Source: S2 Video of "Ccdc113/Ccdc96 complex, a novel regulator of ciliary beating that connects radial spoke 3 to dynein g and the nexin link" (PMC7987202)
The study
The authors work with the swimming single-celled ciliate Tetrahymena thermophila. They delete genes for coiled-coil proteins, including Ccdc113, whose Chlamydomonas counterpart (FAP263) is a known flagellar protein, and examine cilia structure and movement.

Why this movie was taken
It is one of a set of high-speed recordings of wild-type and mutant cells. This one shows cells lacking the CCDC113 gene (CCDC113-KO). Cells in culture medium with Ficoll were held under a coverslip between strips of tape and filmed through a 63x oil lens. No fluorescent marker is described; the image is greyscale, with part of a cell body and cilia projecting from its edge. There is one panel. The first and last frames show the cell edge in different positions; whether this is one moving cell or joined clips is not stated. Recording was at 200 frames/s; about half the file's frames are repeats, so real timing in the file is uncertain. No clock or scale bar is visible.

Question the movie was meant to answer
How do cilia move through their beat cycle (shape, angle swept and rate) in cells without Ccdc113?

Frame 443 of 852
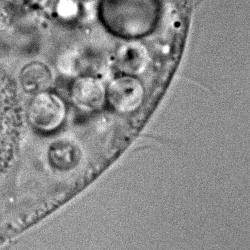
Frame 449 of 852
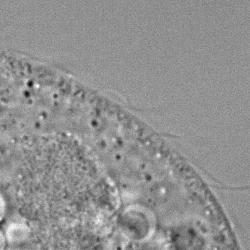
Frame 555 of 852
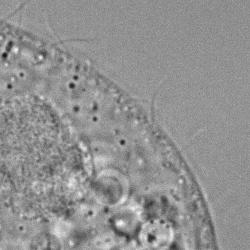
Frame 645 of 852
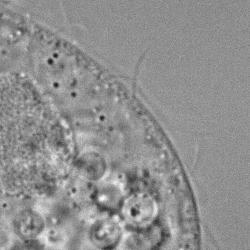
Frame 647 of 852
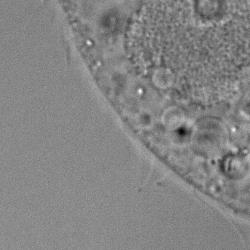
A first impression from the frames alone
A mutant cilium is held at its forward start before the power stroke. Seen: a nearly straight cilium leans about 50 degrees forward of perpendicular and changes angle by only a few degrees over about a dozen distinct images. It then sweeps rearward, while cilia nearer the front complete strokes. Established (from the notes): wild-type Tetrahymena shows no clear pause at stroke reversal, and Ccdc113 with Ccdc96 links the RS3 base to the nexin-dynein regulatory complex. Inference: the dynein set for the power stroke engages late. A hold would be a specific switching fault, distinct from a uniformly slow motor. Only one clear event was seen, and motion out of the focal plane could mimic a hold.

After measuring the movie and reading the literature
One mutant cilium waits before its power stroke
In one cell lacking the protein Ccdc113, one cilium stays nearly still, leaning forward, for about a fifth to a third of its beat before sweeping back; the other two mutant cells that could be measured and the one wild-type cell show no clear case, so the cause is untested.

The tests that would establish a cause (rescue cells, wild-type cells slowed to the same rate, 3D tracking) could not be run. What can be confirmed is one event: one cilium, one cycle, in 1 of 3 testable knockout clips.

That event is real in the image. After removal of cell drift, the outer shaft swings forward from 40 to 80 degrees in recovery, stays mostly at 77-82 degrees from frame 577 to 597, creeps forward until 611, then sweeps rearward through nearly 90 degrees in about 12 images. Images are distinct. The lean is about 45 degrees forward of the local normal. The sweep starts near 615, later than the reader stated. At 200 images per second the strict hold is about 55 ms and the whole slow phase 90-100 ms, in a cycle of about 310 ms, close to the published mutant mean.

Two other bases in the same cell show slow forward turning points, but these are curved or drifting and were not traced cilium by cilium. Knockout clips 2 and 4 show sweeps without a comparable hold; clip 1 could not be registered. The one wild-type clip shows rapid sweeps every 23 images, but its halo hides angles near the cortex, so a brief dwell there is not excluded. An automatic count of long fixed-angle ridges did not separate genotypes.

Projection is not excluded. During the hold the visible shaft is often shorter than before or after, and outer contrast falls to near zero, though the inner shaft is strongest then. A slow or disturbed cell would look the same. Late engagement of dyneins is conjecture. Non-uniform speed argues against evenly slow motion in this cycle, but not against a normal cycle stretched in time.

The paper reports in this mutant a curvature shift still in progress as the cilium comes upright for the power stroke, but Fig 3I, 3K and S6 Fig carry no timing, and the passages read report no pause. The nearest opened paper, on Cfap91, describes pauses at the end of recovery in Chlamydomonas and during the power stroke in Tetrahymena; 3D tracking of normal Tetrahymena found no clear pause at reversal. What is left as new is a timed hold in one CCDC113-KO cilium. It is a modest lead, of a kind already known; dwell times in knockout, rescue and slowed wild-type cells would decide it.

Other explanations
1. Motion along the optical axis mimics a hold. For: beating is three-dimensional; visible length is often reduced (26-41 px) and outer contrast near zero during 575-593, and inner contrast changes at 603-611. Against: inner-shaft signal is strongest during the hold, and the shaft keeps one direction for over ten images. About 0.3; not excluded.
2. State of this cell (slow, compressed or changing beat direction), unrelated to genotype. For: confined to 1 of 3 testable knockout clips. Against: its cycle matches the published mutant mean. Given a real dwell, about as likely as a genotype effect; not separable here.
3. Uniformly slow beat. For: a wild-type cycle stretched about 2.7-fold would lengthen any brief reversal near the cortex, where wild type cannot be read. Against: speed within this cycle is not uniform (near 0, then about 7 deg per image). A specific switching fault is therefore not shown.
4. Contact with, or flow from, the recovering neighbour. For: its arc reaches the held shaft at about 611-623, as the sweep starts. Against: it does not explain onset at 575. About 0.1.
5. Repeated frames or drift: excluded.

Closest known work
Nearest: PMC9776847 (opened, passages). It states that Chlamydomonas flagella with reduced FAP91 or FAP61 'often paused at the end of the recovery stroke and failed to perform a full effective stroke', and that some cilia in Tetrahymena CFAP91-KO 'seemed to pause or even slightly move back during the power stroke'. Same: pause at or near this switch in spoke-base mutants. Differs: gene, and in Tetrahymena the pause is within the power stroke. Left as new: only a timed forward hold in one CCDC113-KO cilium. The Chlamydomonas primary paper was not found in the searches.
PMC7987202 (source; opened): delayed curvature shift in this mutant; no dwell time.
PMC12517402 (opened, passages): no clear pause at reversal in trapped live Tetrahymena, tracked in 3D.
PMC12399478 (opened, passages): RSP3B-KO beats slowly, with waveform varying between neighbours and cycles; no dwell in the passages seen.
PMC6208767 (opened, passages): FAP43/44 mutants, reduced strokes and some immotile or rotating cilia; no timed hold.
PMC10504270 (not opened; search result only): CCDC96/113 and the N-DRC, structural.

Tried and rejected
First angle tracker locked onto the cell edge; replaced by angle-limited tracking. One registration call failed on an unsupported option; clip 1 registration failed (32 px jump).
Automatic searches for long fixed-angle ridges find the held cilium (24 images, -46 deg, 567-613), but also 12 runs of 12 or more images in wild type, 2 and 1 in knockout clips 2 and 4, 11 over three CCDC96-coDel clips and 6 over three DRC3-coDel clips. Many of the longest wild-type ones lie at the image border; others fall on the cortex halo or crossing neighbours. The count does not separate genotypes, so it gives no support to a genotype difference. A forward-side wild-type search found runs up to 27 images; the 14 longest all lie at -53 to -59 deg, by the halo, so a wild-type dwell near the cortex is not excluded. Candidates in other clips were replotted: knockout clip 2 (s126) moves steadily; CCDC96-coDel (s86) and DRC3-coDel (s78, s14) are not clean forward holds but remain unresolved.
Autocorrelation gave a clear period only in wild type (23 images), no peak in clip 3 and weak ones in clips 2 and 4 (44 and 22 images, r below 0.1); these are not used as beat rates. A static stub in CCDC96-coDel (151-199) was not counted because base, tip and phase could not be read.

